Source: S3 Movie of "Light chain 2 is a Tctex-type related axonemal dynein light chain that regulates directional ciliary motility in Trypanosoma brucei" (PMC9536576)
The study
The authors identify a Tctex-type dynein light chain, TbLC2, in procyclic-form T. brucei, a parasite with a single motile cilium. They knock it down by doxycycline-induced RNAi, alone or together with FLAM3 (a protein that keeps the cilium attached to the cell body), and measure growth, ciliary beating and swimming.

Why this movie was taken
It is one of three example movies of freely swimming LC2 knockdown cells, illustrating classes used to sort 10 s swimming tracks by the ratio of net displacement to path length. The caption says only "LC2 knockdown"; whether FLAM3 is also knocked down is not stated. Single panel, label-free phase contrast, no fluorescent marker, so grey levels are optical contrast only. Recorded at 45 frames per second (about 0.022 s apart) and played at the same rate; the printed clock runs from 0.000 to 9.812 s. The caption gives a 10x objective (the methods say 5x for tracking). Scale bar 10 µm.

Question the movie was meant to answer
How does an LC2 knockdown cell swim, and how does its position and direction of travel change over about 10 s?

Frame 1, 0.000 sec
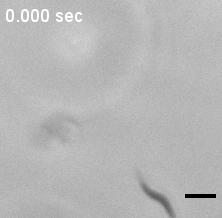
The subject is a procyclic *Trypanosoma brucei* cell, a slender parasite driven by one cilium. The cilium arises near the posterior end and runs forward along the body, bound to it by an attachment zone that includes FLAM3, with a short free tip at the anterior. Inside, axonemal dyneins slide neighbouring doublet microtubules to make bends. In normal cells these waves mostly start at the tip and run toward the base, pulling the cell forward tip-first, while base-to-tip waves tend to accompany reorientation. Because the cilium is attached, its waves also bend the body. In other work, disrupting outer-arm dyneins in trypanosomes weakened tip-to-base beating and forward swimming. This movie asks how far, and in what direction, a cell depleted of TbLC2 travels.

The focused cell holds a shallow S-bend along at least 20 µm of its length, with its far end outside the field, so the body is flexed in opposite directions at once, as expected if it carries a wave. Its faint, tapering end is probably the anterior with the ciliary tip, though tilt out of focus could also thin it. A second, curled and defocused object is probably another cell at a different depth. One frame cannot reveal wave direction or travel.

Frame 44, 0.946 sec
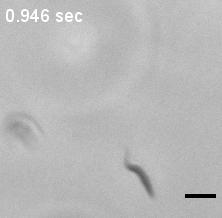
The cell is swimming forward, slender end first, because its cilium sends waves from tip to base. Each bend can be followed: it appears at the thin leading end, reaches mid-body within about 0.1 s and flattens toward the blunt rear while an opposite bend forms in front. About ten bends of each sense leave the front per second. The cell advances about 9 µm in 0.95 s with little change of heading, and its blunt end, now inside the field, trails behind, which supports the thin end being the anterior. Axonemal dyneins therefore slide doublets in an alternating, propagating pattern despite the knockdown, perhaps through residual TbLC2 or motors that do not need it.

The posterior also swings sideways by about 3 µm, but only every 0.35-0.45 s, several bends per swing. That is probably the curved body rolling about its long axis, as forward-swimming trypanosomes do in other work [PMC3499580].

The defocused object is very likely a second, active trypanosome: it travels about 11 µm in a different direction, which argues against shared fluid drift, and repeatedly changes from curled to ring-like, probably by rolling or tilting through depth.

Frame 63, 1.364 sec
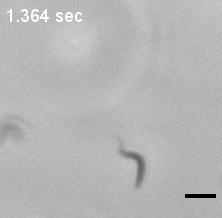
The cell keeps swimming tip-first at about the same pace, advancing roughly 4 µm in 0.42 s (about 10 µm/s), with no marked turn. Bends still arise at the thin anterior and run back past mid-body, about nine per second, so tip-to-base waves continue to pull it. One of them grows deep by the end, folding the body by almost a right angle near its middle. Such deep flexion suggests that force from the cilium still reaches the body through the attachment zone. That weakly argues against extensive detachment, but does not settle whether FLAM3 was depleted.

The posterior swings to one side and then the other while the path holds. The swing spans several bends, so rolling of a curved body explains it better than recoil from single beats, and it is not a reorientation.

The thin anterior end fades and reappears, which also fits a rolling or tilting cell. The second cell, still changing shape, moves about 3 µm farther away and is leaving the field.

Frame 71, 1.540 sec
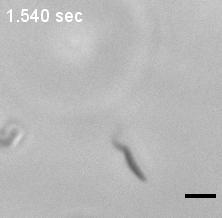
The cilium is sending waves from tip toward base, the direction that pulls a trypanosome forward. The deep mid-body bend shifts toward the blunt posterior as it flattens, an opposite bend follows it rearward from the anterior, and a new bend of the original sense appears near the tip and starts back in turn. Each bend occupies successive positions along the body without a gap. Residual or TbLC2-independent dynein activity is evidently enough to propagate bends along the attached body.

Successive bends of one sense follow each other about every 0.1 s, or roughly nine per second in projection. Other work gives 15-20 Hz for the tip-to-base beat of T. brucei [PMC6737910]. Rolling of the cell shifts the projected rate, so the cilium's own rate could be somewhat higher, and I would not call the beat slow from this alone.

The cell body advances only about 2 µm, while its posterior swings sideways about 3 µm, probably as the curved cell rolls. The second cell keeps changing shape at the field edge.

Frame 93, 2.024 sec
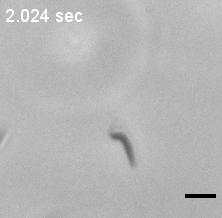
The cell keeps swimming forward on a sustained beat. It advances about 5 µm in 0.48 s (roughly 10 µm/s), as before, still without a lasting turn. Residual or TbLC2-independent dynein activity therefore still yields net thrust, not just bending in place.

Bends of alternating sense start near the tip and run back, about eight to nine per second. An anterior kink moves to mid-body and flattens in the rear, an opposite, nearly right-angle bend follows the same course, and then the first sense returns, so dynein-driven sliding keeps switching sides of the axoneme and the wave direction stays tip to base. Between the strongest bends the body is nearly straight with only a small hook at the tip.

The posterior swings about 3 µm to one side, back and over again at intervals of about 0.4 s while the path holds, again consistent with rolling.

The cell looks shorter at times, with a blurred tip, probably because its front tilts through depth; the stiff subpellicular microtubule corset makes true shortening unlikely. The second cell has almost left the field.

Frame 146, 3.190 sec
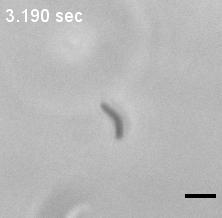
The knockdown cell briefly stalls and then recovers. Its middle advances about 9 µm in 1.17 s (7-8 µm/s on average), but speed falls from about 10 to below 5 µm/s between roughly 2.4 and 2.8 s. The cilium's bending changes at the same time. From about 2.38 to 2.60 s the regular train of rearward bends stops: the front stays hooked to one side, the rear lies almost straight, and the hook creeps toward the tip instead of travelling back. The stall therefore looks like a pause in tip-to-base propagation, perhaps with a weak base-to-tip shift of one bend, although the front is also tilted through depth and fast motion of its faint tip could be hidden.

The restart is visible. A large bend then leaves the front, becomes a deep mid-body C and reaches the rear over about 0.2 s, slower than earlier bends, and alternating bends resume. By 3.190 s the cell moves at about 11 µm/s on its former heading. In other work base-to-tip beating goes with reorientation [PMC6737910]; here the pause leaves direction unchanged.

The outline varies from about 17 to 13 µm, consistent with tilting or rolling. The second cell has gone, and another defocused body, probably a third trypanosome, is entering behind.

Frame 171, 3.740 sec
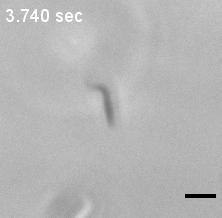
The knockdown cell swims tip-first faster than before its stall. Its middle advances about 6.5 µm in 0.55 s (roughly 12 µm/s), steadily and on the same heading, while its posterior swings about 3 µm from side to side and so seems to gain ground in bouts.

Tip-to-base waves are again regular, about nine bends per second. A nearly right-angle bend moves from the front to mid-body and flattens in the rear, an opposite bend does the same from about 3.56 s, bending the rear third strongly, and a fresh front bend closes the interval. Axonemal dyneins thus alternate sides and pass bends into the thicker posterior. Bend rate is not clearly higher than before the stall, so the extra speed more likely comes from each beat, or from the cell lying flatter in the image plane.

The thin anterior reappears after 3.19 s, restoring the cell's length and supporting tilt rather than shortening. The defocused third body keeps changing shape, as a rolling trypanosome would.

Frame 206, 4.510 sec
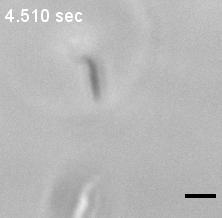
The knockdown cell keeps swimming tip-first at a brisk, even pace. Its middle advances about 9-10 µm in 0.77 s (roughly 12-13 µm/s) without a pause or turn, on waves that keep running from tip to base at about nine bends per second. The anterior right-angle bend travels to the rear third, an opposite bend follows it back through mid-body, and the cell ends much as it began, straight behind with a hooked front. Axonemal dyneins therefore still carry bends the length of the attached body.

The rear also holds a shallow curve of one sense for around 0.2 s before it reverses, longer than any single bend lasts, and the blunt posterior swings about 3 µm sideways with it. This is what a rolling, slightly curved cell would show.

The defocused third body flexes like an active trypanosome. Its visible leading end advances about 7 µm, on a path roughly 50° from that of the focused cell, so shared drift cannot explain both.

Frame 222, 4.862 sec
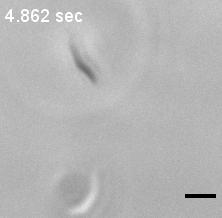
The knockdown cell is swimming tip-first on a train of bends that runs from ciliary tip to base. Between 4.686 and 4.862 s, a bend in the anterior third moves behind mid-body as an opposite bend forms in front. That opposite bend then moves through the middle to the rear, and a third, of the first sense, starts at the tip and follows. Axonemal dyneins therefore still alternate sliding and pass bends to the rear body. A cycle takes about 0.11-0.15 s in projection, and the steady step of each bend from one moment to the next makes it unlikely that whole beats are being missed.

The cell's middle advances about 5 µm (roughly 14 µm/s), at least as fast as before. Its posterior swings several micrometres sideways and returns without a lasting turn. The swing lasts about two bends, so it probably combines rolling of the curved body with recoil.

The defocused third body flexes into opposite C-shapes while its leading end advances only 1-2 µm, so shared drift is unlikely to explain the focused cell's progress.

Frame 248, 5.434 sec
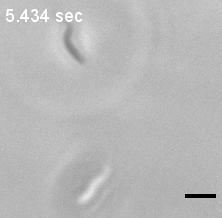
The knockdown cell keeps converting its beat into steady tip-first travel. Its middle advances about 7 µm in 0.57 s (roughly 12 µm/s), along nearly the same heading, so the faster swimming seen since about 3.2 s persists. The posterior swings about 3 µm sideways at intervals of roughly 0.3 s without deflecting the path, probably from rolling together with recoil.

Axonemal dyneins still produce bends of alternating sense that run from tip to base. The body is nearly straight at first, then folds almost at a right angle near the front; that bend moves back through mid-body while a small opposite hook forms at the tip, and by 5.434 s the hook's bend has become an opposite C. Bends now follow at about seven per second, slightly less often than before, with no loss of speed that I would trust over so short a time.

The defocused third trypanosome passes through C and S shapes and moves about 4 µm at a wide angle to the focused cell, so shared drift cannot explain both paths.

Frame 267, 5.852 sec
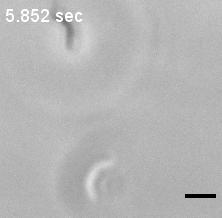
The knockdown cell is still swimming tip-first on an active beat. Its posterior advances about 5 µm in 0.42 s (roughly 12 µm/s), keeping the recent pace and heading, while it swings about 3 µm from side to side. I read the swing as rolling and recoil, although a slight change of heading is harder to exclude now that the anterior is passing out of view.

Axonemal dyneins continue to bend the body in both senses, and the bends can be followed rearward: a C flattens toward the rear as a new front bend forms, and an opposite, nearly right-angle front bend then moves toward mid-body. Tip-to-base waves therefore persist as far as the front can be seen.

The third trypanosome turns from one C-shape, through nearly straight, into a deep opposite C, advancing about 3 µm. This reversal is slow, whereas quicker bends run back along its thin front. The deep C is therefore probably a lasting curve of the rear body seen from opposite sides as the cell rolls, not a single ciliary beat.

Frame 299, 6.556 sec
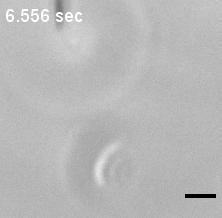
The focused knockdown cell keeps swimming forward until almost its whole body has left the field. Its posterior advances about 7 µm in 0.70 s (roughly 10 µm/s), with little gain at first, while swinging about 3 µm sideways and back. With the anterior hidden, its wave direction and final heading cannot be judged.

The third trypanosome now provides the evidence on beating. It advances about 5-6 µm (7-8 µm/s), thin end first, so that end is probably its anterior. Small bends form at the thin tip and run back along the front half every 0.1 s or so, which shows dynein-driven waves from tip to base. The rear half behaves differently: its deep C opens, reverses sense and reverses again, one full cycle lasting about 0.7 s. Because several front waves pass during each reversal, the rear most likely keeps a fixed curve that flips in projection as the cell rolls about its long axis. The two cells' paths diverge by roughly 50-60°, so shared drift cannot explain both.

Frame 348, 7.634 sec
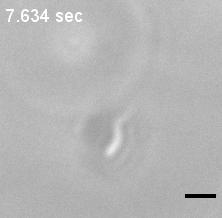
The focused knockdown cell completes its run and swims out of the field at about 7.25 s, so its remaining path cannot be judged. Its posterior advances about 7 µm from 6.556 to 7.084 s (13-14 µm/s), swinging sideways as before. In all, the posterior covers about 75 µm between 0.24 and 7.08 s (11 µm/s on average) with no lasting turn: TbLC2 RNAi left this cell with persistent tip-first swimming.

The third trypanosome also keeps swimming, thin end first, advancing about 9 µm (8-9 µm/s) while its posterior swings 3-5 µm sideways and returns. Its rear curve changes from a C to the opposite C and back in 0.5-0.7 s, while faster bends, about eight per second, start at its thin tip and run rearward. The fast bends are the ciliary beat, and they show tip-to-base waves here too. The slow reversal is probably the curved cell body rolling. Rolling at a few turns per second or less is known from other forward-swimming trypanosomes, where it comes from the asymmetry of the body [PMC3499580].

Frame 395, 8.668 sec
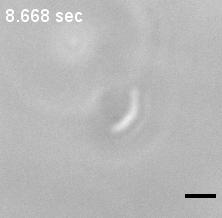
The third trypanosome keeps swimming tip-first, somewhat more slowly: its middle advances about 7-8 µm in 1.03 s (roughly 7 µm/s), against 8-9 µm/s before. Its dyneins still send alternating bends from the thin tip rearward at about eight per second, and consecutive positions of each bend leave no doubt about the direction along the front half.

The rear body carries a much slower change. Its C reverses sense about every third of a second, so a full cycle lasts 0.6-0.7 s and several ciliary waves run through each half cycle. Where a front bend has the same sense as the rear curve, the two add up to a deep C; where they differ, the cell looks straight or S-shaped. The last change to an opposite C is therefore part of this slow cycle, probably rolling of a curved body, and not an irregular beat.

The posterior swings 2-4 µm and gains ground in steps, at the pace of the slow reversal. No clear turn is visible.

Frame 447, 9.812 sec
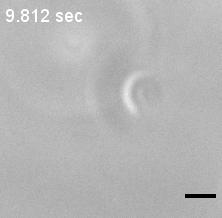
The third trypanosome is still converting its beat into tip-first travel as the recording ends. It advances about 6-7 µm in 1.14 s (roughly 6 µm/s), without a clear turn. Its posterior gains ground in steps while swinging about 4-6 µm sideways and back.

Axonemal dyneins still drive bends of both senses, which start at the thin tip and run rearward many times per C-reversal, so tip-to-base waves continue to the end. The rear curve reverses again between about 9.1 and 9.2 s and once more near 9.63 s, holding the intervening C for about 0.4 s, a little longer than earlier half cycles. Rolling may have slowed as its travel slowed, but one half cycle cannot show that.

Both tracked cells thus show that TbLC2 RNAi can leave persistent forward swimming, the focused cell probably belonging to a high-displacement class. Without a matched free-swimming control or a measure of residual TbLC2, the movie cannot show whether their swimming is weakened.

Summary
A procyclic trypanosome swims by passing dynein-driven bends along its attached cilium, and tip-to-base waves pull it forward tip-first. From 0 s until it left the field at about 7.25 s, the focused TbLC2 knockdown cell swam this way. Its bends can be followed from the thin anterior into the rear body almost throughout, at about 7-10 per second in projection. It moved at about 9-10 µm/s until 2.3 s, slowed below 5 µm/s between 2.4 and 2.8 s, and then moved at about 11-14 µm/s from 3.2 s. During the slow phase the rearward bends stopped for about 0.2 s: a single bend was held near the front and crept toward the tip. A large, slow rearward bend then restarted the beat, with no change of heading. The posterior swung about 3 µm sideways every 0.3-0.4 s, more slowly than the beat, probably because the curved cell rolls. A second active trypanosome left early. A third, defocused one entered from about 2.5 s and swam thin end first at about 6-9 µm/s until 9.812 s, with tip-to-base waves of about eight per second on its front and a slow reversal of its rear curve every 0.6-0.7 s, probably rolling. The two longer paths diverged by roughly 50-55°, so shared drift cannot explain both. Dynein activity sufficient for swimming therefore persisted, from residual TbLC2 or from motors that do not need it.

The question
The movie answers this largely for the focused cell. It swims forward with a nearly constant heading, drifting by about 10° over the first 2 s. Its posterior covers about 75 µm between 0.24 and 7.08 s. With the beat and roll averaged out over about 0.2 s, path length exceeds net displacement by less than 1%; a finer track of mid-body, which includes the side-to-side motion, is nearly twice the net displacement. It belongs with the most directional class: tracked the same way, the cells in the study's medium and low persistence movies end only about 31 and 10 µm from their start. Frames at 0.000, 2.024, 4.510 and 6.556 s show this best. Its last 2.5 s are unseen and depth is hidden. The third cell, at 4.510, 6.556 and 9.812 s, also keeps its general heading. Without free-swimming controls, two cells cannot show whether knockdown weakens swimming.

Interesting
1. The focused cell pauses its tip-to-base waves at about 2.4-2.6 s and restarts without turning. A bend that slips toward the tip could be a brief, failed switch to base-to-tip beating, which in other work goes with reorientation [PMC6737910]. I am fairly sure that propagation paused and unsure of any reversal, because the front was tilted. Recording at 200 frames per second in several focal planes, in knockdown and uninduced cells, would show how often such pauses occur and whether TbLC2 loss makes them commoner.

2. The cell swims faster after the pause (about 12-14 against 10 µm/s), yet bends do not come more often. Each beat may become more effective, or the cell may lie flatter in the image plane. Confidence in the increase is moderate, in the cause low. Three-dimensional tracking with simultaneous beat analysis would test this.

3. The projected rate of about nine bends per second lies below the 15-20 Hz reported for T. brucei [PMC6737910]. Rolling near 2.8 turns per second, the rotation rate measured in bloodstream forms [PMC3499580], would split a beat of about 12 Hz into components near 9 and 15 per second, and a weaker component near 15 is present. So the cilium may beat faster than it looks. The study's uninduced cell, held in an optical trap, gives no usable comparison, as its motion is strongest at only 5-6 Hz above the slow turning. Confidence that the beat is slowed is low; filming free uninduced cells in the same way would settle it.

